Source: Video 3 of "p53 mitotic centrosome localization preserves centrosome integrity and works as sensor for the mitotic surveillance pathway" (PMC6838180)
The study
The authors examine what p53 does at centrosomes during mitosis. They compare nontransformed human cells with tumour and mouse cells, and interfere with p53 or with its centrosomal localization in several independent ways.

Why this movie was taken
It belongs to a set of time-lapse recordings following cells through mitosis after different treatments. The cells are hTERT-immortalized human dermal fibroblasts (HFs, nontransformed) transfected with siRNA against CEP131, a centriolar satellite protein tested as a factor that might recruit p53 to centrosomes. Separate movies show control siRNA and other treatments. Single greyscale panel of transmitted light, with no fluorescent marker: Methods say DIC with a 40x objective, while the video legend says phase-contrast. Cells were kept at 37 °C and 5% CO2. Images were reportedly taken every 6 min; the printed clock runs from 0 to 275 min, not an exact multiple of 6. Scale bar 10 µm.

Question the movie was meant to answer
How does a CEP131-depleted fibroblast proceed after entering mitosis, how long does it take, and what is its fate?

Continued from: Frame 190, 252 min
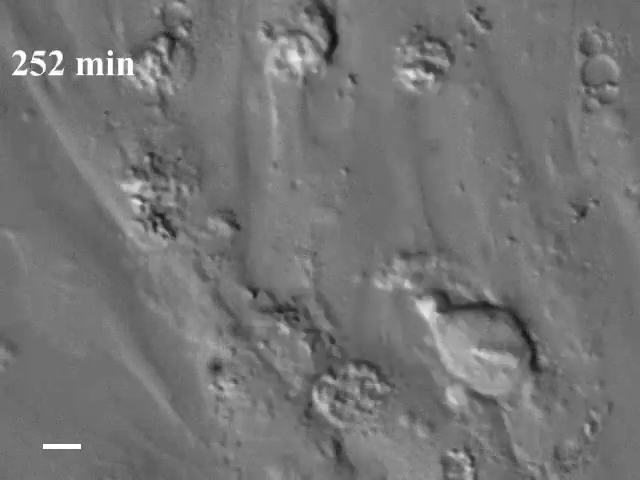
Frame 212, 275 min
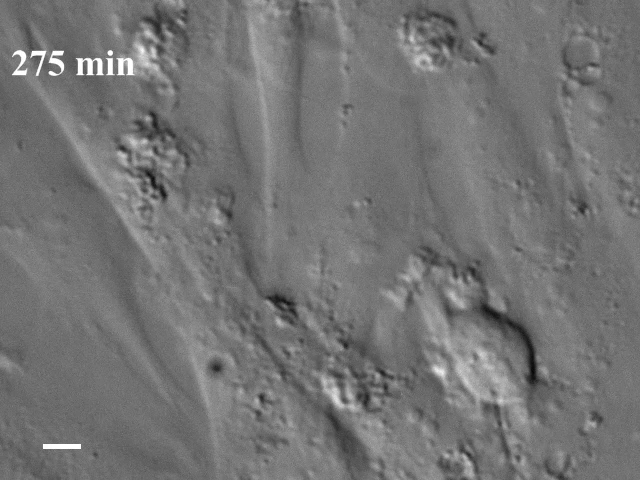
The third fibroblast ends the recording, at 275 min, without dividing, and its supposed metaphase plate now looks like a surface fold. The ridge drifts to the cell's lower side by 264 min, merges with that margin by 269 and is gone by 275, with no chromosome separation or furrow. This corrects my leaning toward a plate. The body loses some relief but keeps a steep outer edge, so cortical tension has probably only partly relaxed. Its strand-end remnant becomes ragged and knobbed rather than smoothly spread, which would fit blebbing or fragmentation.

The lower fibroblast persists only as a dark knot and scattered granules, without recovering a cell outline, which supports its death. The mass containing the central cell's compact lobe moves out of view between 257 and 269 min, too readily for a respread cell. The rounded granular patch nearest the third cell, about 21 µm across at 252 min, becomes a low, irregular cluster; it is a separate drifting body joined to older granules, not one of the collapsed cells.

CEP131-depleted cells can therefore round here, but none divides unambiguously, and one probably dies after prolonged rounding. The central cell's split remains only a possible cytokinesis, and p53's role cannot be read.

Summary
A fibroblast entering mitosis disassembles focal adhesions and rounds up under actomyosin tension. Centrosomes organize the spindle poles, the checkpoint holds anaphase until kinetochores attach, and the cell then divides and respreads. Here, CEP131 siRNA-treated fibroblasts rounded, but none divided unambiguously, and one probably died after staying round.

The lower cell became compact by 17 min, was nearly spherical by 24 min and kept a smooth outline until 90 min. It broke into a lumpy, knobbed chain by 96 min and gathered into a compact, knobbed body by 120 min. It stayed raised to 228 min, then lost its relief by 240 min and left only granular remains.

The central cell rounded late, remaining elongated and anchored at 72 min. A cleft appeared at 107 min and formed two joined lobes; one flattened by about 150 min, while the compact one stayed knobbed, turned granular from 228 min and drifted out of view after 252 min. A third cell rounded at 155–174 min, changed shape repeatedly and remained undivided at 275 min. Neighbouring fibroblasts stayed spread, so there was no general loss of adhesion.

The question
The lower cell answers it best. It entered mitosis at about 12–17 min, stayed rounded 66–72 min and collapsed at 90–96 min without two daughters. The legend reports a cell dying about 1 h 18 min after entry, which fits. In the control-siRNA movie a fibroblast showed a chromosome plate, split into two smooth daughters about 30–36 min after becoming compact, and flattened soon after. The p53-siRNA movie instead shows prolonged rounding, then violent blebbing, resembling the lower cell.

Death is therefore the probable fate, inferred from shape. Neither chromosome alignment nor anaphase was resolved, and optics differ between movies. The central and third cells' fates remain open. One example per treatment, with no knockdown or p53 signal visible here, cannot assign the death to CEP131 or centrosomal p53.

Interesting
CEP131 loss delays mitochondrial apoptosis in a T-cell line [PMC10724242], so the death here probably needs another trigger, such as a faulty mitosis. Confidence is low; a caspase sensor with chromatin and p53 reporters, and a CEP131 rescue, would test this.

The lower cell stayed contracted and knobbed for about two hours before flattening. Caspase-cleaved ROCK1 drives such contraction in dying mouse fibroblasts [PMC8087448]; persistent RhoA activity after failed mitotic exit is the alternative. The contraction is clear; its cause is not. Annexin V and myosin reporters would distinguish them.

The central cell's smooth lobe swelled from about 12 to 20 µm wide between 120 and 138 min, then flattened while its partner stayed compact. A bleb may have swollen and collapsed, or cytoplasm may have flowed between unequally tense daughters. Confidence is low to moderate; chromatin and membrane labels with 3D imaging would test this.

The third cell pulled away from an anchored lobe (203–216 min), leaving a thread. Incomplete adhesion release could tear off cytoplasm; unequal division is less likely. Confidence is moderate; paxillin, chromatin and midbody markers would test it.

